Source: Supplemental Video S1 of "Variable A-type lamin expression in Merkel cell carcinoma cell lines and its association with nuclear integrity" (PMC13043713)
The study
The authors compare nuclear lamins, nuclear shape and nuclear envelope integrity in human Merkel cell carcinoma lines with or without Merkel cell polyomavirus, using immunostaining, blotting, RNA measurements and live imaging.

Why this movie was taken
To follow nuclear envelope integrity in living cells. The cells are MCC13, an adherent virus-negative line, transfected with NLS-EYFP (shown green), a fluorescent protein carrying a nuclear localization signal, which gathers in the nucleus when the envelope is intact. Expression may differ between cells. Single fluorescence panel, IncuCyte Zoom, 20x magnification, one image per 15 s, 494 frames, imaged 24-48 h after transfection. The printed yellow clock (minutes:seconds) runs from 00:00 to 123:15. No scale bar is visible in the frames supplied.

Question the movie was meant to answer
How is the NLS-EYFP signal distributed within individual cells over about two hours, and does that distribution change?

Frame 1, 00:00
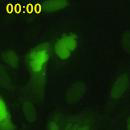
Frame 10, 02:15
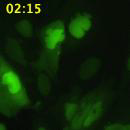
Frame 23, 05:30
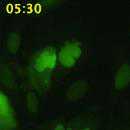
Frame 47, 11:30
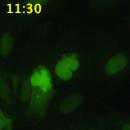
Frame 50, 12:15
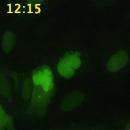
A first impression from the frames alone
A dim neighbour moves past the brightest cell shortly before that cell's first rupture. Measured against the notched nucleus, a faint oval nucleus appears to travel smoothly along the brightest cell's flank from 00:00 to about 21:00, roughly three of its own lengths, then nearly stops. It keeps its outline throughout. The brightest nucleus develops its cleft and finger-like lobe during the passage and ruptures at 22:30. The notes mention differing motion of nuclei but not this passage. That a passing neighbour squeezes or drags the brightest cell is inference from timing in one instance; conversely, the intact moving nucleus suggests fast migration need not cause leakage.

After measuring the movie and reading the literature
Neighbour passes a cell before rupture: probably coincidence
A faint intact nucleus really does glide past the brightest cancer cell and has moved off again when that cell's nucleus bursts, but this was seen before only one of the cell's four ruptures, and nothing in the movie shows that the neighbour caused it.

The passage is real, and it is one event. After removing frame jumps, one dim oval nucleus can be followed up the left flank of the brightest cell. It covers about 61 pixels, three of its own lengths, at 3-4 pixels per minute, and slows at about 18-19 minutes. Part of its early motion is drift of the reference nucleus. It stays brighter than its surroundings, so no leakage is seen. Two automatic trackers lost it beside the bright cell, so its middle stretch rests on a seeded fit checked by eye.

Whether the passage matters cannot be tested here: that needs many passages and a marker for membranes and unlabelled cells. The evidence is mixed. For an effect, the two nuclear outlines are only 3-5 pixels apart from about 11 to 17.5 minutes, and the bright nucleus becomes less convex in the later part of that contact-like period, at three of three thresholds, and stays so until it ruptures. This supports the first reader's description of the cleft, and I withdraw my earlier statement that lobing came first.

Against an effect, the gap has reopened to 8-11 pixels at rupture. Only one of this cell's four ruptures has a recognised passage before it. The nucleus is just as lobed in two other intact spells without one. Given four ruptures in about 70-78 intact minutes, a rupture within 5-12 minutes of any chosen event is expected 23-46% of the time. The bright nucleus moves opposite to the passer, so it is not dragged. In the companion movie, five of five ruptures of one nucleus happen with no visible neighbour within 29 pixels, although unlabelled cells could be there and the cell line is probably different.

The likeliest account is therefore coincidence between ordinary migration and a fragile, lobed nucleus. Cause remains untested. Persistent deformed sites that rupture repeatedly are known (PMC13761373); that paper is the nearest I opened. The intact moving nucleus shows only that this one smooth nucleus did not leak.

The source paper reports repeated ruptures but no passage in the parts read. A side finding is more useful: Fig 7, labelled MCC13, matches file MOESM2 rather than this movie, and Fig 5 reports lobular nuclei in about 24% of MCC26 and about none of MCC13. This lobed cell may thus be MCC26. Supplemental Fig S10, which could decide, could not be opened in two attempts.

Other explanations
Neighbour squeezes or stresses the nucleus and contributes to rupture, about 13%. For: gap 3-5 px and a solidity fall in the same minutes at three of three thresholds. Against: gap reopened before rupture; 3 of 4 later ruptures of this cell without a recognised passage; similar solidity at other times.
Shared cause: the bright cell retracts and re-extends, moving and deforming its own nucleus while opening its flank, about 9%. For: tail shortens and body rounds at f17-37, then re-extends. Against: no cytoskeletal marker, so untested.
Neighbour drags the bright cell, about 2%. Against: the bright nucleus goes down (y 53 to 68) as the neighbour goes up.
Artefact of joined tracks or reference drift, about 1%: overlay continuous and passage survives a second reference.

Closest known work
PMC13761373 (opened, keyword passages), nearest: blebs on deformed nuclei are persistent sites of multiple ruptures. Same: NLS reporter and repeated rupture of a misshapen nucleus. Differs: MEFs; no passing neighbour in the passages read.
PMC13043713 (source, opened): same movies, reversible repeated ruptures; no passage.
PMC8730821 (opened, keyword passages): nuclear shape follows motion of the cell's own adjacent boundary; no rupture by neighbours in the passages read.
PMC8657813, PMC5527285 (abstracts only): rupture from the cell's own cytoskeletal forces.
PMC12933115, PMC12583611 (abstracts only): rupture in external confinement.
Left as new: a single uncaused-or-caused passage before rupture; 7 searches gave no paper on rupture triggered by a passing neighbour.

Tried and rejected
Template track lost at about f40. Unseeded tracker found the passage only to f40, so it is a half-passed positive control. Kymograph ambiguous because other faint structures cross it. My claims that lobing preceded the passage and recovered before rupture were withdrawn after testing three thresholds. The S2 f219 measurement that failed was redone: gap 44-46 px. An automatic S2 rupture search also flagged f396, f403 and f444, but these look like tracker jumps, not ruptures. Masks at f238-244 include cytoplasm and were not used. Dragging rejected by opposite motion.

